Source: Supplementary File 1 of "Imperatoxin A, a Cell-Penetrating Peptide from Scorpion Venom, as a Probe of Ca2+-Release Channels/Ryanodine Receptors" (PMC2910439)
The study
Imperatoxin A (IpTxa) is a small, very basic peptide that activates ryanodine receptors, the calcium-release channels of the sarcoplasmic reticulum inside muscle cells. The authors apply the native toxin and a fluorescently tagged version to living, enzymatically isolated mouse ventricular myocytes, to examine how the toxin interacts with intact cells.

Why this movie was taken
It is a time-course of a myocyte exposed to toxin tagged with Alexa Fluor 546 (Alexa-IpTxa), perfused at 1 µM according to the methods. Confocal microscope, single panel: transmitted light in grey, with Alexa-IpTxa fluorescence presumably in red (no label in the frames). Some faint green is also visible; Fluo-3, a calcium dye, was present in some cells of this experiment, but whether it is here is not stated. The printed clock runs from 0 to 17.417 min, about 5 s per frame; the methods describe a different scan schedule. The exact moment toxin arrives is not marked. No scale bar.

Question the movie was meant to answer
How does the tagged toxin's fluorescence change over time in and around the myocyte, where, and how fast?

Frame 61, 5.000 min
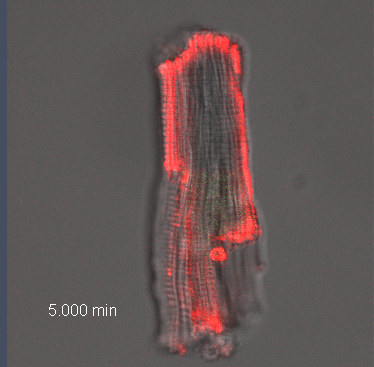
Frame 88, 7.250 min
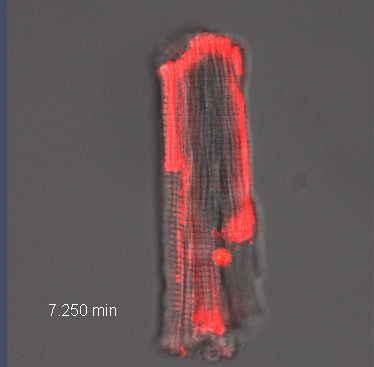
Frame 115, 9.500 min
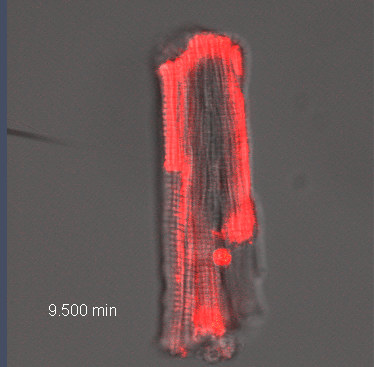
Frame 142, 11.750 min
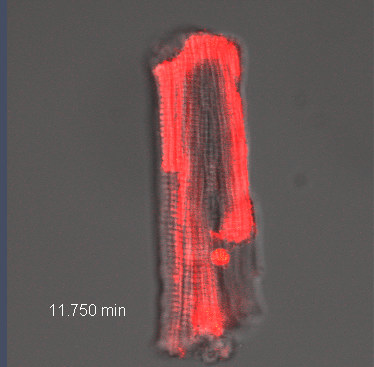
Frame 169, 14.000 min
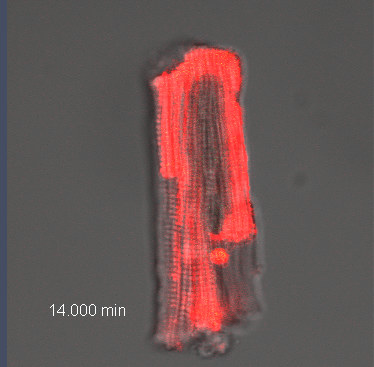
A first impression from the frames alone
Alexa-IpTxa fills the core as a closing arch, advancing from the end as well as from the sides. Frames: in resting scans a dense stained shell thickens for more than 10 min and leaves a tapered dark core closed by a rounded arch under the upper end. The cap deepens along the myofibril axis while the flanks broaden sideways, and the inner edge stays fairly steep. Knowledge: T-tubules are mainly transverse and open along the whole surface, so a pure T-tubule route should stain Z-line rows at many depths early. Inference: shell-like filling from an end suggests toxin moving through the interior, or along axial tubules, while being captured by abundant sites, so each layer loads before the next. Entry through permeable ends is possible. The background does not explain this pattern. Glow from the saturated rim, or a sloping cell surface cut by the focal plane, could mimic it.

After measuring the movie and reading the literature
Labelled toxin slowly fills heart cell from edges inward
In the one heart muscle cell filmed, a fluorescent scorpion toxin stained the cell from its end and both sides inward over about 15 minutes, leaving a shrinking dark core, but the film cannot show which route it took or that it prefers to enter by the end.

What cannot be tested comes first. There is one cell in one focal plane, with no z-stack, inert tracer or second movie. The route of the toxin, the role of binding and the integrity of the cell end are therefore unproven.

What is seen is clear. In resting, aligned scans, staining closes on the core as nested arches. The mid-level front moved inward at 13 of 13 boundary strips: four at the upper end, five on the right flank and four on the left. The core was no brighter than the bath at 3-5 minutes and much brighter by 15.

The idea that the end leads does not hold generally. The end front is 1.5 to 1.9 times deeper than on the right flank, but nearly equal to the left flank, 29-37 against 28-29 pixels. An along-fibre preference was seen against one of two sides, and cell thickness could explain the difference.

The shell is clipped in the display. I therefore tested whether the front is only a brightening, unchanging glow. Scaling a fixed profile by the paper's rim curve fails early and late. In almost unclipped pixels on the right flank, growth is steeper deeper in: exponent 1.21 to 1.59 and 1.17 to 1.75 from 8 to 16 pixels in two time windows. Against this, the earliest window shows no steady trend without bath subtraction, deep ratios are nearly constant, and a freely chosen rim curve would fit much of the deep signal. So part of the apparent motion is thresholding, and the case for delayed spread leans on Figure 8, where bulk rises while the membrane region falls, taken to be this cell.

The reader's mechanism is partly supported. Slow inward spread is favoured; "each layer loads before the next" is not, because Figure 8's outer region shows no plateau for about 11 minutes and the gradient widens. The argument against T-tubules is too strong: mouse tubule mouths are constricted, and a sticky peptide could give the same shell. A damaged end also remains possible. Square-root timing is not diagnostic.

Figure 7D appears to show this cell and its arch at 10 minutes, and Figure 8 plots the edge-before-bulk order. Figures 1-3 and 6 do not show the time course. The text never mentions an arch or a front and leaves the mechanism open. No search result described such a front for a related peptide. What remains new is a spatial measurement of a slow, edge-inward spread in one cell: an ordinary kind of process.

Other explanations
1. Capture along T-tubules (about 20% as main route). For: mouse tubule mouths are constricted and exchange is slowed (PMC6251183); a sticky cation would still give a shell. Against: advance from the end, where transverse tubules do not lead along the fibres. Not excluded; the reader's argument rules out only freely conducting tubules.
2. Scaled blur or glow from the rim (about 10% as whole cause). For: near-constant deep ratios and free-curve fits. Against: clip-free exponents rise with depth, interior rises while rim falls, and signal outside the flank drops to near bath in about 5-7 px early.
3. Cell thickness, or sloping surface cut by the focal plane, with staining from above and below (about 25% strong contribution). It could make the arch and the difference between the two flanks. No z-stack.
4. Damaged, permeable end or torn steps (about 25% contributing). For: early stain at end and ledges. Against: both flanks load, the cell still contracts late, and Alexa-maleimide marked only surface patches in one other cell (Fig. 7B).
5. A nucleus forming part of the dark core: Fig. 8 ROI-3 stays low; location in the movie is inferred.
Contributions can combine, so percentages overlap.

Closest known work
Nearest: PMC2910439 (opened, source): same data; displays the arch (Fig. 7D) and edge-before-bulk kinetics with continued bulk rise (Fig. 8). Left as new: only the spatial measurement of the front, its depth-dependent delay, and the side-by-side end and flank depths in this one cell.
- PMC6251183 (opened): constricted mouse T-tubule mouths and slowed tracer exchange; no toxin.
- PMC3816693 (opened, passages): maurocalcine-fragment uptake in glioma cells after 2 h; no front.
- PMC7919042 (opened, passages): review, repeats that Alexa-IpTxa enters mouse myocytes.
- PMC4178378 (opened, passages): only its reference list cites anisotropic ATP diffusion in rat myocytes (Vendelin and Birkedal 2008, not opened).
- PMC10488113 (opened, passages): dextran as a death stain, relevant to a leaky end.
- PMC10208580 (listing only): toxin-receptor structure.

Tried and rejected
- "Fastest from the end": withdrawn as a general claim; left-flank depth nearly equals the end.
- Pure scaled rim profile: rejected with the Fig. 8 curve and by clip-free exponents, but not for a freely chosen rim curve.
- Square root of time: not discriminating.
- Sarcomere banding as proof of tubule staining: period present but F-T correlation 0.05-0.14 in core; inconclusive.
- Bath rise as cause: bath falls while core rises.
- Drift or contraction: resting frames only; end outline steady within about 1-2 px to 11 min.
- Small sphere turning from ring to disc: saturates, not used.

